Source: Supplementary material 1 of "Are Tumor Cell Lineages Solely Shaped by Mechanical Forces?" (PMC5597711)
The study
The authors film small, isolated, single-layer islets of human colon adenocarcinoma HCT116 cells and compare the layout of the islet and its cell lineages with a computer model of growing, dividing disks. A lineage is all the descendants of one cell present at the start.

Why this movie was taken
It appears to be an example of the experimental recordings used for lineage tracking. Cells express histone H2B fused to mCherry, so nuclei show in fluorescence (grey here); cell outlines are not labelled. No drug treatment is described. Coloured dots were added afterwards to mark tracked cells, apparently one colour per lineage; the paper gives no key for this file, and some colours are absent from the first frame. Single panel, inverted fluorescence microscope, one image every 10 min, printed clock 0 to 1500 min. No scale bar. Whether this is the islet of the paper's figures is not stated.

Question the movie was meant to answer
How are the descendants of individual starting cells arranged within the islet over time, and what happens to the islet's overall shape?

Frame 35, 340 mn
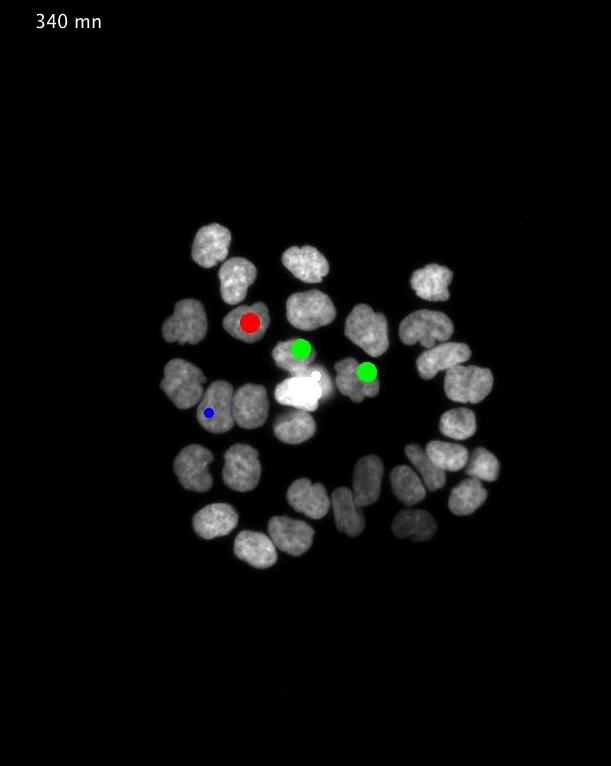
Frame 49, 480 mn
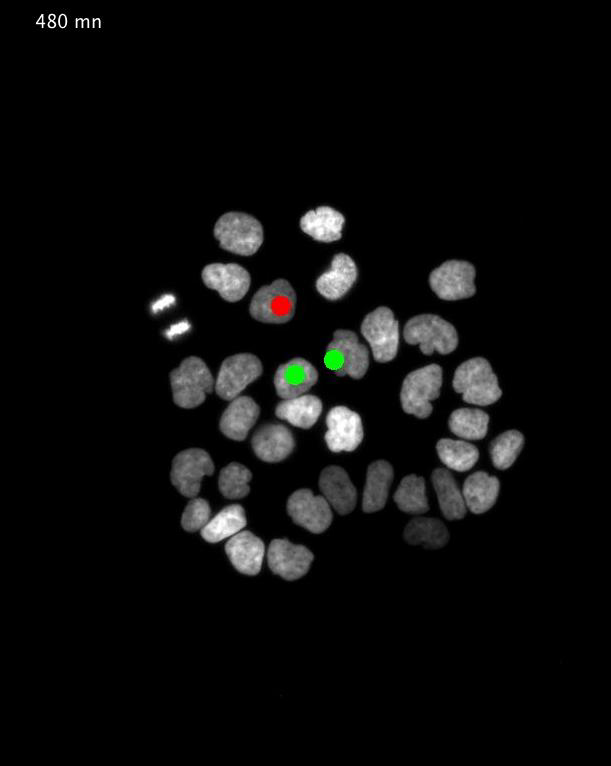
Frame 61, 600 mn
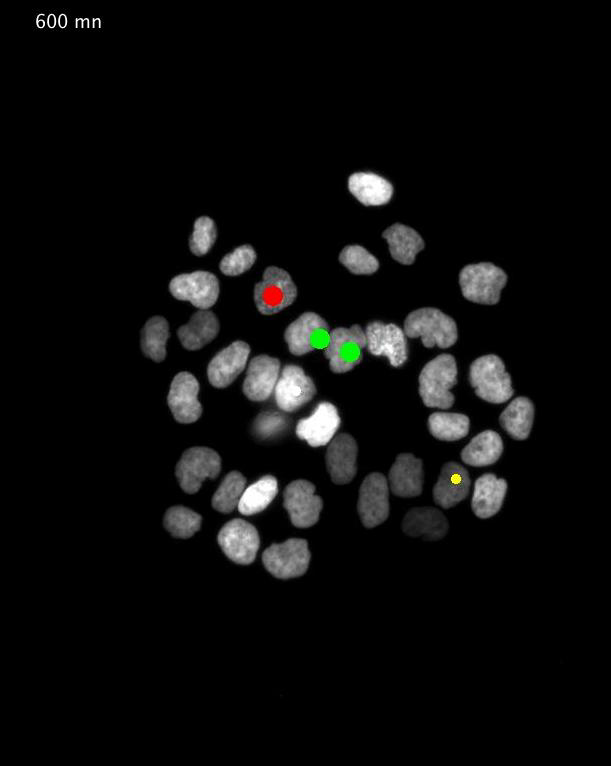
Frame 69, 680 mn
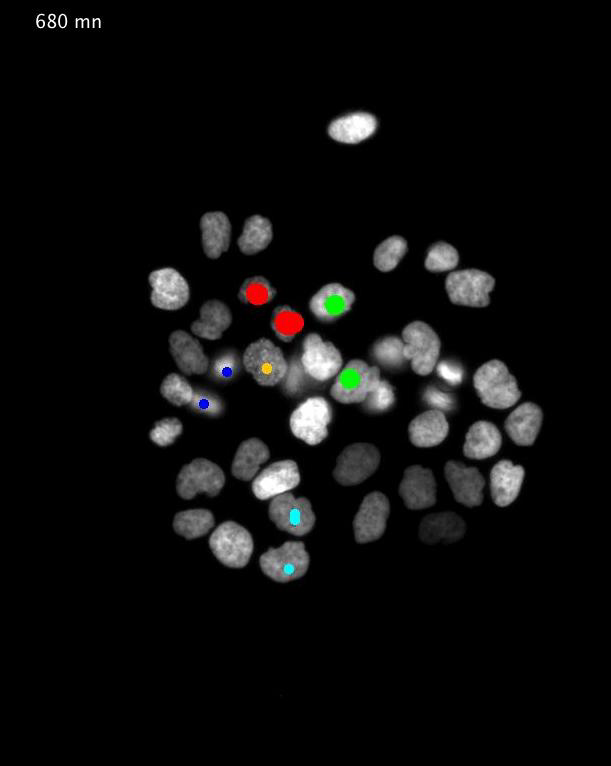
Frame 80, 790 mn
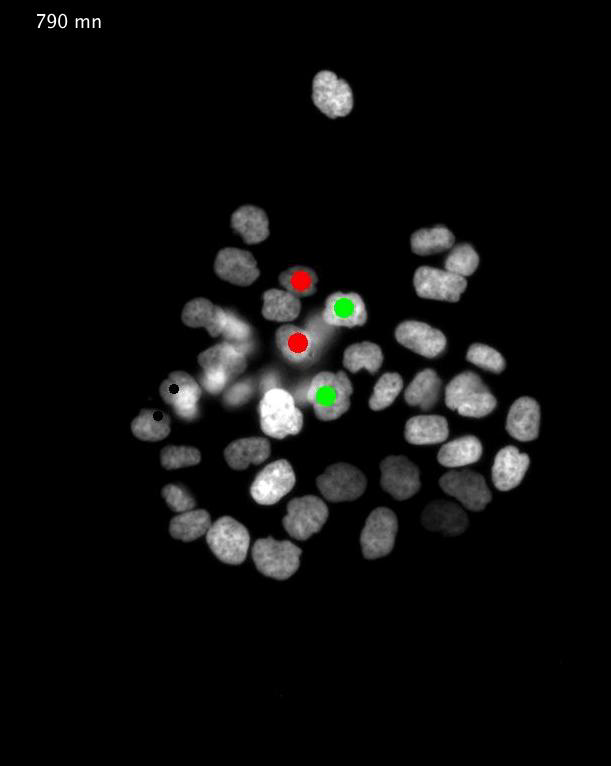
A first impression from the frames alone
The cell that later divides abnormally appears to be one of the two cells squeezed together at 340 min. Seen: two grey nuclei brighten side by side by about 300 min, overlap at 340 and part by about 380. One appears traceable as the persistently very bright nucleus at 480, 600, 680, 790 and 850 min. It divides irregularly at about 870-910 and leaves a bilobed daughter. The other seems to be the marked neighbour, which divides in the ordinary burst at about 770. The notes treat the squeeze and the faulty division as separate events. Inference: compression, nuclear damage or a failed cell-in-cell event could precede mis-segregation about 9 h later. The cell could instead have been abnormal already, for example by carrying more DNA. This is one case with gaps between the sampled frames.

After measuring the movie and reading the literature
Overlapped cell later divides slowly, without proven link
In a small island of colon cancer cells, one of two nuclei that slide past each other at about 5.5 hours is indeed the one that divides slowly about 9 hours later, but two of the three overlapped nuclei that I followed divided at normal speed and the slow one gave its daughters equal chromatin, so no link between squeeze and slow division is shown.

The causal half of the finding fails the tests that can be run; the tracking half holds. Rupture, DNA-damage and membrane labels are absent and there is no second recording, so a mechanism cannot be tested here.

The first reader suspected that the bright cell which divides badly near 900 min is one of two cells pressed together at 340 min. It is. The left, lobed nucleus (B) crosses its neighbour (W), which blurs and passes from B's right to its upper left in about 50 min. Integrated histone signal separates them: B goes from 228k to 250k and W from 171k to 168k. W condenses at about 740-750 min and separates at 770; B condenses at about 840-850.

The event is less dramatic than it looked. W brightens before contact because its nucleus narrows; its total signal is flat. The white patch at 340 min is the light of two nuclei added together and clipped. Engulfment cannot be formally excluded, but both nuclei come out whole.

B's mitosis is unusual in timing: about 60-80 min, at least 50 given the lost focus, against 20-30 min in 10 of 10 comparison divisions chosen by eye. One daughter is bilobed, the other crenated, yet they hold equal histone signal, ratio 1.00-1.07, as in four readable control pairs at 1.04-1.09. Three further pairs gave 1.19-1.50 but were spoiled by overlaps. Gross mis-segregation is not seen; loss of one or two chromosomes would be invisible. The bilobed daughter condenses suddenly at about 1290 min and leaves the plane; that it dies is an inference.

Does the crossing cause the slow division? Of three overlapped nuclei followed to division, one was slow. W, with the same contact, was on time, and so was the yellow-dotted cell, overlapped at frames 13-25. Three cells give no rate, and yellow was overlapped soon after birth, so it is an imperfect control. B's histone signal shows no step.

I first thought B was odd from the start, because it is lobed and has a dark hole in frame 1. Measured against all nuclei, it is not: average solidity, hole 4th to 8th of about 28. That explanation is withdrawn. Crowding during mitosis remains possible and untested; the cause is unknown.

Sustained confinement is already known to delay mitosis in HeLa cells. The source paper does not discuss this in the passages read or show it in Figs 1, 5-8 and 14; its second film is a simulation. What remains is one correctly traced cell.

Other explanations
1. Compression at 340 min damaged B and caused the slow mitosis. For: right cell, right order. Against: 2 of 3 overlapped nuclei divided on time, no H2B step, no gross mis-segregation. About 4%.
2. Crowding close to or during mitosis (flattening at frames 58-66, blurred neighbours against B at 71-85, packed at 84-92) slowed the division. For: close in time, B is pushed out of focus. Against: other mitoses in the centre (orange, W) also blur and stay at 20-30 min. About 15%, untested.
3. B was abnormal from the start. My first reading rested on its lobed, holed nucleus; a check goes against it, since neither feature is an outlier. A hidden genetic defect is possible. About 15%, untested.
4. B is polyploid. For: among the highest H2B in the islet throughout. Against: H2B expression varies widely between cells, and the rise from 166k to 384k is about one ordinary doubling. Cannot be separated from high expression; a variant of 3.
5. Tripolar division with two products re-fused into the bilobed nucleus. For: smeared shapes at frames 92-101. Against: equal H2B in the two daughters, not 2:1. About 5%, and about the form of the division, not its cause.
6. Failed cell-in-cell event. Against: both nuclei stay whole and pass in about 50 min; no membrane label. About 3%.
7. Tracking swap at the overlap. Against: H2B levels and shape. About 3%.
The rest is chance variation in mitosis length.

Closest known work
Nearest opened: PMC3382600 (passages): HeLa cells confined between surfaces show delayed mitosis, multi-daughter and uneven divisions and death. Same: mechanical constraint and slow mitosis. Differs: sustained, controlled confinement through the division, many cells. Left as new here: only the single traced sequence of a brief crossing followed 9 h later by a slow mitosis with equal daughters, without evidence of a link.
PMC10822581 (passages): toroidal (holed) nuclei as a marker of chromosomal instability. Relevant only as a lead; B's hole is not unusual in this islet, so I no longer use it as evidence.
PMC8032240 (attempted, not open).
PMC5527285 and PMC10329659 (abstracts only): nuclear deformation, rupture and genome damage; no such lineage.
PMC2289843 (abstract only): uneven segregation in multipolar divisions; B's daughters are equal.

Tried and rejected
Own claim withdrawn: that B was already abnormal in shape at frame 1. Measured against all nuclei its solidity is average and its hole is within the range.
Automatic tracking through the overlap swapped to the neighbour and was replaced by waypoints. Waypoint tracking of the bilobed daughter failed from frame 118, when the watershed split it, and was redone. Sister ratios for green, red and yellow (medians 1.50, 1.34, 1.19) discarded because nuclei merged or dots hid them; kept pairs are therefore selected. Saturated-object chains as an automatic mitosis timer were not specific. Counting overlaps by solidity or area found almost none, so there is no islet-wide control rate; the yellow case was found by eye. In a check the rows labelled green and red show other nuclei (W, and the blue-dotted cell); green was timed from a check. Brightening as chromatin change: rejected, integrals nearly flat.

